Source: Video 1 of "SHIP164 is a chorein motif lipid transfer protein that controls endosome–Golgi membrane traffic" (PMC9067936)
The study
SHIP164 (also called UHRF1BP1L) has a predicted chorein motif, as in the lipid transport proteins VPS13 and ATG2, and earlier work linked it to the early endocytic pathway. The authors test whether it can carry lipids, where it sits in cells, and what it does there.

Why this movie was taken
Antibodies against SHIP164 did not give a reliable immunofluorescence signal, so the authors first looked at tagged SHIP164 introduced into cells, which is present at higher than normal levels, alongside endosome markers. This is a high-magnification view of part of a living COS-7 cell (monkey kidney line) expressing SHIP164-mRFP (magenta) and EEA1-GFP (green, a marker of early endosomes). It is a single merged panel, imaged by spinning-disk confocal microscopy. Frames are 2 s apart; the printed clock runs from 00:00 to 00:14 (minutes:seconds), 8 frames in all. Scale bar 1 µm.

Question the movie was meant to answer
Where is the SHIP164 signal relative to EEA1-labelled endosomes, and how does it behave over several seconds?

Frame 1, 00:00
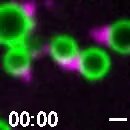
Early endosomes are the sorting stations that receive newly internalised membrane and send it back to the surface, to the Golgi or on to lysosomes. EEA1 binds Rab5 and the lipid PI3P on their cytosolic face and helps tether endosomes before fusion, so a confocal section through each one shows an EEA1 ring around an unlabelled lumen. SHIP164's predicted chorein motif suggests a protein that moves lipids between closely apposed membranes. The movie asks whether it coats these endosomes or occupies some neighbouring structure, and whether that association lasts.

At the start, SHIP164 is not spread around the endosomal membrane. It is concentrated in compact patches, about 1 µm across, pressed against the outside of several EEA1 rings. One patch fills the cleft between two neighbouring endosomes, a fainter strand reaches from one of these to a small endosome about 1 µm away, and others sit on one side of a single endosome. The signals overlap mainly at the border, where optical blur alone could mix them. The patches could be clusters of small vesicles, tubules or a protein condensate; light microscopy at this scale cannot tell. The endosomes are large, about 1.1–2 µm across from ring crest to ring crest, and two are joined by a strongly EEA1-positive zone, probably docked. Overexpression may enlarge the patches, and possibly the endosomes too.

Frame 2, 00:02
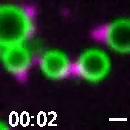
The SHIP164 patches stay attached while the endosomes move, so their contact looks like a physical attachment and not chance proximity. The middle endosome shifts by about 1 µm in 2 s, opening a gap from its right-hand neighbour, which hardly moves. The SHIP164 patch remains in that gap and now spans it, touching both EEA1 rings. On the moving endosome the contact shifts from the underside toward the facing side, so the endosome probably pivots about the patch or the patch slides over its fluid membrane. The average speed of about 0.5 µm/s fits motor-driven transport along microtubules, though one step cannot show this.

On the other side of this endosome, the fainter strand that already reached the small endosome shortens from about 1 to 0.5 µm as the two approach, and its thin middle brightens. It stays in contact at both ends, so this material appears to be compacted where the other patch is pulled out. The remaining patches keep to their own endosomes, without spreading around the rings. A faint, small SHIP164 spot lies away from any EEA1 ring in view, so not all SHIP164 need sit on these endosomes. The persistence of the patches favours a deformable, adhesive material, such as clustered vesicles or a condensate, but does not show that it holds the endosomes together or transfers lipid.

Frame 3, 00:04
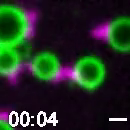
The endosomes in the chain now shift in the same broad direction, as might be expected if the SHIP164 patches connect them mechanically, but not as a rigid unit. The middle endosome and its right-hand neighbour, nearly still in the last interval, each shift about 0.5 µm on headings roughly 45° apart, and the small endosome docked to the large one moves in parallel with the middle one. The endosome at the far right stays almost in place, so this is not drift of the whole field. Local cytoplasmic flow or a shared microtubule could also move them together, so coupling remains a guess.

Because their headings differ, the gap between the middle pair widens by about 0.3 µm, to about 0.8 µm, yet SHIP164 still spans it, now as a longer, dimmer bridge. Its summed signal is nearly unchanged, which suggests that existing material is being stretched or rearranged and not lost. On the large endosome, the patch now extends further along the flank but still does not encircle the ring. The far-right patch keeps its tapered shape, so deformation is seen mainly where endosomes move.

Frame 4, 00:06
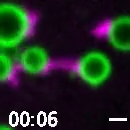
The two middle endosomes are pulled in opposite directions, and the SHIP164 material between them yields without breaking. One moves about 0.7 µm toward the large endosome and its partner about 0.35 µm the other way, roughly doubling the gap to 1.8 µm in 2 s. Opposing motion weakens my suggestion that the chain moves as a unit: any coupling must be compliant, with separate forces, probably motors, acting on each endosome.

SHIP164 now forms a long, dim bridge, brighter near both EEA1 rings, which supports redistribution of existing material anchored at each end. At about 0.6 µm wide it looks too broad for one membrane tubule, favouring clustered vesicles or a condensate. The bridge itself lacks clear EEA1, so it is not obviously a drawn-out early endosome.

The small endosome also separates from the large one, leaving only faint EEA1 between them, so their apparent docking was reversible. Its SHIP164 patch still links it to the middle endosome.

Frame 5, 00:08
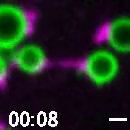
The two middle endosomes keep separating, drawing the SHIP164 material between them into a thinner bridge. The gap grows from about 1.7 to 2.3 µm, slower than before, and most of this comes from the right-hand partner moving toward the far-right endosome. The bridge thins unevenly: it is still clear beside the partner but necks down about 0.5 µm from the middle endosome, where residual SHIP164 lines the facing flank. The summed SHIP164 signal of the bridge and its ends falls by less than a tenth, so material is probably draining toward the ends and little has left the focal plane. At roughly 0.5 µm across with blur, its width no longer argues strongly against a tubule.

The link between the middle and small left-hand endosomes also weakens; most of that SHIP164 follows the small endosome and stays on its flank. Clusters can apparently be partitioned.

The far-right patch changes from a tapered point to a slanted band although its endosome barely moves, so, contrary to my earlier note, pulling by endosomes is not needed for reshaping.

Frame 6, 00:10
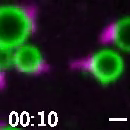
The SHIP164 bridge between the two middle endosomes has apparently parted, dividing its material between them. Their gap grows from about 2.3 to 2.7 µm, and roughly 1 µm between the remnants now lacks visible signal. The break lies near the middle endosome, where the bridge was thinnest, as expected for failure at a neck, although a very fine or out-of-focus strand could remain. Each remnant keeps its attachment: the partner carries a tail about 1.2 µm long, and the middle endosome a shorter tuft that is clearer than its earlier residue, probably because material gathered there.

The tail's failure to round up within 2 s argues against a very fluid droplet, but fits clustered vesicles or tubules, or a viscous condensate. Both endosomes separate no faster once the bridge parts, and if anything slightly slower, so it was probably not restraining them much. The middle endosome has come up against the large one, while the small endosome passes out of view, leaving part of its SHIP164 patch at the edge of the field.

The far-right endosome also shifts about 0.3 µm, and its SHIP164 patch travels with it, supporting firm attachment there.

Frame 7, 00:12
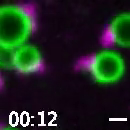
The pull on the severed SHIP164 material has largely ended, and both remnants now shorten toward their own endosomes. The two middle endosomes have almost stopped separating, their gap growing only about 0.1 µm, yet the clear space between the remnants widens from roughly 1.1 to 1.5 µm. The middle endosome now rests against the large one, which may be what halts it; why the partner also slows is not visible. Retraction therefore explains most of the widening, which supports a real break. The partner's tail shortens by about 0.2 µm and becomes thicker, while the middle endosome's tuft draws closer to its flank, where SHIP164 and EEA1 overlap. Slow relaxation without full rounding fits a viscous condensate or a cohesive vesicle cluster, and a retracting tubule remains possible.

The far-right endosome shifts about 0.3 µm, but its SHIP164 patch does not follow: it moves about 0.2 µm the other way along the flank and ends up lower, about 20° further round the ring and close to the partner. Correcting my last note, this contact is persistent but not fixed to one spot: the endosome probably rolls, or the patch slides over its membrane.

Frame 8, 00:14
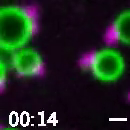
The severed SHIP164 material keeps relaxing onto its own endosomes now that the two middle endosomes have stopped separating. Their gap stays near 2.8 µm, yet the clear space between the remnants grows from about 1.5 to 1.8 µm. Most of this comes from the partner's tail, which shortens from about 1.0 to 0.8 µm and gathers into a compact clump; the middle endosome's tuft retracts a little too. Taking seconds to become compact still fits a viscous condensate or a cohesive vesicle cluster, and retracting tubules are not excluded.

The middle endosome's tuft stays on its flank, but its EEA1 ring is slightly dimmer and more filled in, perhaps cut away from its equator, so the overlap with SHIP164 there may be projection and not mixing.

The far-right endosome moves about 0.28 µm and this time carries its patch along, while the large endosome stays almost in place. At the edge of the field where the small endosome disappeared, an EEA1 ring comes back into view with SHIP164 on one side, most likely the same endosome still carrying its patch. Across 14 s, SHIP164 patches therefore deform, divide and shift without visibly spreading around the endosomes; lipid transfer remains untested here.

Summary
Early endosomes receive and sort internalised membrane, and EEA1 on their cytosolic face outlines each one as a ring. SHIP164, overexpressed here, forms compact patches pressed against one side of these rings. At 00:00 one patch fills the cleft between two neighbouring endosomes. As these endosomes move apart, probably pulled by motors, the patch stays attached to both and is drawn into a bridge. The bridge spans about 0.8 µm at 00:04, thins unevenly to about 2.3 µm at 00:08 and has apparently parted by 00:10, leaving a remnant on each endosome. Its summed signal changes little, so material is redistributed and not lost. Once separation stops, with the middle endosome resting against the large one, the longer tail shortens and gathers into a clump by 00:14, as cohesive, slowly relaxing material would. Other patches reshape or shift along their endosomes but remain in contact. This movie alone fits clustered vesicles, a condensate or tubules. Later work reports that overexpressed SHIP164 accumulates small vesicles in tightly packed clusters anchored to Rab5-positive early endosomes, and reads their division into smaller clusters as liquid-like behaviour (PMC12583604); a vesicle cluster held together as a condensate is therefore the likeliest reading. The movie does not test lipid transfer, and overexpression enlarges the clusters in that account.

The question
SHIP164 lies beside EEA1-labelled endosomes, in patches touching the outside of the rings and not distributed around them. This is visible throughout, most clearly at 00:00, 00:04 and 00:14. Overlap is limited mainly to the contact border, where blur can mix the signals. Over 14 s the patches persist, mostly travel with endosomes, stretch (00:04–00:08), divide (00:10) and compact (00:14). The movie therefore answers location and short-term behaviour clearly for these few endosomes. It answers only partly what the patches are: it cannot resolve vesicles, tubules or condensate, nor show whether SHIP164 at normal levels behaves alike. In the paper's Video 2, SHIP164 tagged at its own gene in HeLa cells forms only small separate puncta, about 0.4 µm with blur, so patches of this size are probably an overexpression effect.

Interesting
1. SHIP164 material stretches, necks, parts and recoils (00:04–00:14). It may be vesicles held together by weak, reversible links. I am fairly confident of the behaviour but not its basis. Photobleaching would test exchange within it, and mutants that bind vesicles but do not cluster them would test the links.

2. Patches occupy one flank yet can shift around it; the far-right patch moves lower between 00:10 and 00:12 while its endosome moves the other way, then travels with it. A mobile membrane domain or a rolling endosome could explain this. Confidence is moderate, because one optical section can mislead. Fast volumetric imaging with a marker of a fixed endosomal domain would separate these, and adding ER or retromer markers could identify the domain.

3. A faint EEA1 structure accompanies the partner endosome beside its SHIP164 patch (00:04–00:14), and the ring also carries a small pointed bulge away from the patch that is largely gone by 00:14. They could be a small early endosome caught at the patch and a short bud, or out-of-focus parts of the ring. Confidence is low. Super-resolution imaging in three dimensions, with a labelled endocytic cargo, would distinguish these.

